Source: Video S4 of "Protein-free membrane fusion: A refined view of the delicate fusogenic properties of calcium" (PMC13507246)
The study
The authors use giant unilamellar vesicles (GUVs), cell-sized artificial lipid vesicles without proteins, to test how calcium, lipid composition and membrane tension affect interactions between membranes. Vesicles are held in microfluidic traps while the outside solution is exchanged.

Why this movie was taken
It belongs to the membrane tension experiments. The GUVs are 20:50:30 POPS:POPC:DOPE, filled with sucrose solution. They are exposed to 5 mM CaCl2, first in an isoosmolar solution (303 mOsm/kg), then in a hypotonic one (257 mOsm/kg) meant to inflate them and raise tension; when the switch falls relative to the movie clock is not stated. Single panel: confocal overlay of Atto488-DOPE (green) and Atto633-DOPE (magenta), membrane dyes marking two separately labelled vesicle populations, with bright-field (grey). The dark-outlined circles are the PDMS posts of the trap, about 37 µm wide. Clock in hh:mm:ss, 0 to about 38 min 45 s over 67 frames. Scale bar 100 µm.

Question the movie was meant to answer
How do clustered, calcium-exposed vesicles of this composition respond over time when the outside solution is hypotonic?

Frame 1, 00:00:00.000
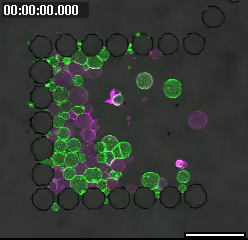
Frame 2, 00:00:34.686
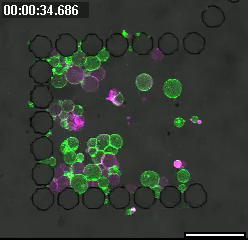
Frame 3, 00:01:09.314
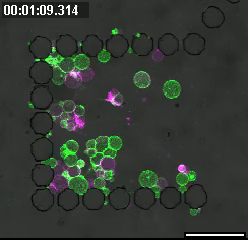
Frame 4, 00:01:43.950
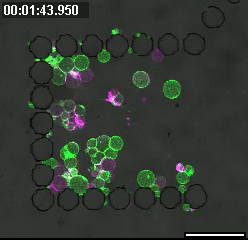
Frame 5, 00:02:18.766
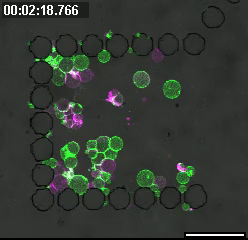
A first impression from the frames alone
Lasting calcium-bridged contact passes lipid over tens of minutes without opening into hemifusion or fusion. Seen: the Atto633 vesicle keeps a straight dual-dye contact with the Atto488 group to the end. Its free surface stays mainly Atto633, while the Atto488 share at the free edge rises about 2.5-fold by the earlier notes; the solitary Atto633 vesicle shows no such gain. Established: lipids in a fluid bilayer spread over a vesicle this size within about a minute, so an open stalk or diaphragm should mix the outer leaflets quickly. Inference: exchange is limited at the contact, through rare transient stalks, calcium-immobilised lipid or a dehydrated contact acting as a barrier. That would be a state between docking and hemifusion.

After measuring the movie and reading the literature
Touching vesicles slowly share lipid without fusing
In one movie, all four measured artificial vesicles stuck by calcium to differently coloured neighbours slowly picked up the neighbours' dye without merging, while the one that touched none did not; a single tiny lipid bridge could account for the slowness.

The test that would settle the mechanism, bleaching one partner and quenching the outer leaflet, cannot be made on an overlay movie. What can be measured is whether lipid passes.

It appears to. Calcium holds the Atto633 vesicle under the lower green clump in place from about frame 3 to frame 67, and it never merges. On its free side the Atto488 share rises from 0.105 to 0.295, in all three sectors of the cap, and the result survives shifting the centre by a pixel. Three other Atto633 vesicles in contact with green membrane also gain, making 4 of 4; the one solitary Atto633 vesicle stays near its floor, 0.08 to 0.11. In Video S3, with more DOPE, one adhering vesicle does the same faster. Video S1 gave no clear gain in 3 crowded vesicles.

Some measurements pull the other way. Only the target loses Atto633 as it gains Atto488; the other three do not. The partner's green share falls, but so does that of a clump vesicle not touching the target. Two-way exchange is therefore not shown, and lipid from burst neighbours, which the authors themselves mention, remains a rival.

The interpretation is only partly right. The reader argued that slow exchange rules out hemifusion, because lipids cross a vesicle within about a minute. That is the time to spread over a surface, not to find a nanometre-wide exit. For a 13 µm-radius vesicle one permanently open 5 nm neck would give about 10-49 minutes at assumed diffusion constants (estimate); three fitted vesicles gave 7-24 minutes. Published hemifused pairs also exchange lipid far more slowly than free diffusion predicts. A small lasting stalk suffices; a new state between docking and hemifusion is neither shown nor excluded.

The source paper reports the main biology. Fig. S5 excludes contact zones and finds mixing in vesicles touching the other colour; Fig. S8 shows the same lipid mixture hemifusing without fusion at higher calcium; Fig. S12 covers this hypotonic experiment. I found no single-vesicle time courses there. With four contacting vesicles, one solo control and one optical plane, that addition is modest.

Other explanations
(a) Rare, transient stalks or a dehydrated docked contact as a barrier, the reader's intermediate: about 17%. The steady target curve allows it; nothing selects it over one small open neck. Untested.
(b) Lipid from burst neighbours spreading onto the vesicle, named by the authors for the hypotonic condition (Fig. S12 legend): about 13%. For: vesicles vanish in the first frames, and 3 of 4 contacting vesicles gain Atto488 without losing Atto633. Against: the target's gain is gradual, spread over the cap, with Atto633 loss.
(c) Monomer transfer through water: about 3%. The solo vesicle does not gain comparably.
(d) Focus change, out-of-focus green, bleed-through, bleaching or colour subsampling as the whole cause: about 7%. Against: level outside does not rise, whole-field Atto488 falls 11.1 to 9.9 while Atto633 holds 5.0 to 4.75, and the false rim on the solo vesicle is only 2-4 units. For: single plane at 0.30 NA, and clump vesicles change brightness.

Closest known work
Nearest, opened: PMC13507246 (source): same system and phenomenon, called hemifusion; it uses trap- or segment-averaged FRET. Left as new: only the slow curves of four single vesicles.
PMC5374201 (opened, passages): hemifused GUV pairs with slow outer-leaflet exchange, tau 71 s, ascribed to a non-expanded site; differs in SNAREs, myricetin and shorter time.
PMC7615193 (opened, passages): tension delays lipid mixing sixfold by raising stalk energy, little effect when tightly docked; differs in GUV-bead geometry.
PMC8203622 (opened by keyword, only references returned; abstract read in search): metastable tight docking before hemifusion, enhanced by divalent cations; nearest to the proposed state.
PMC13108542 (abstract only): Mg2+-mediated GUV adhesion.

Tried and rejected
Automatic circle tracking failed on the target and lower-left vesicles (circles collapsed onto bright contacts); those a check values were discarded for hand-placed centres with a per-ray edge, then tested by +/-1 px jitter. Between-posts Atto633 control in Video S3 failed: the fixed box lost the vesicle after frame 1. Video S1 discs too crowded. Reciprocal gain in the partner was tested and is not specific. Exponential and linear fits do not separate mechanisms. Lower-left frames before about 9 are unreliable because another vesicle lies on the measured arc. The leaflets cannot be told apart. Bright-field subtraction and 8-bit compressed video make ratios approximate.

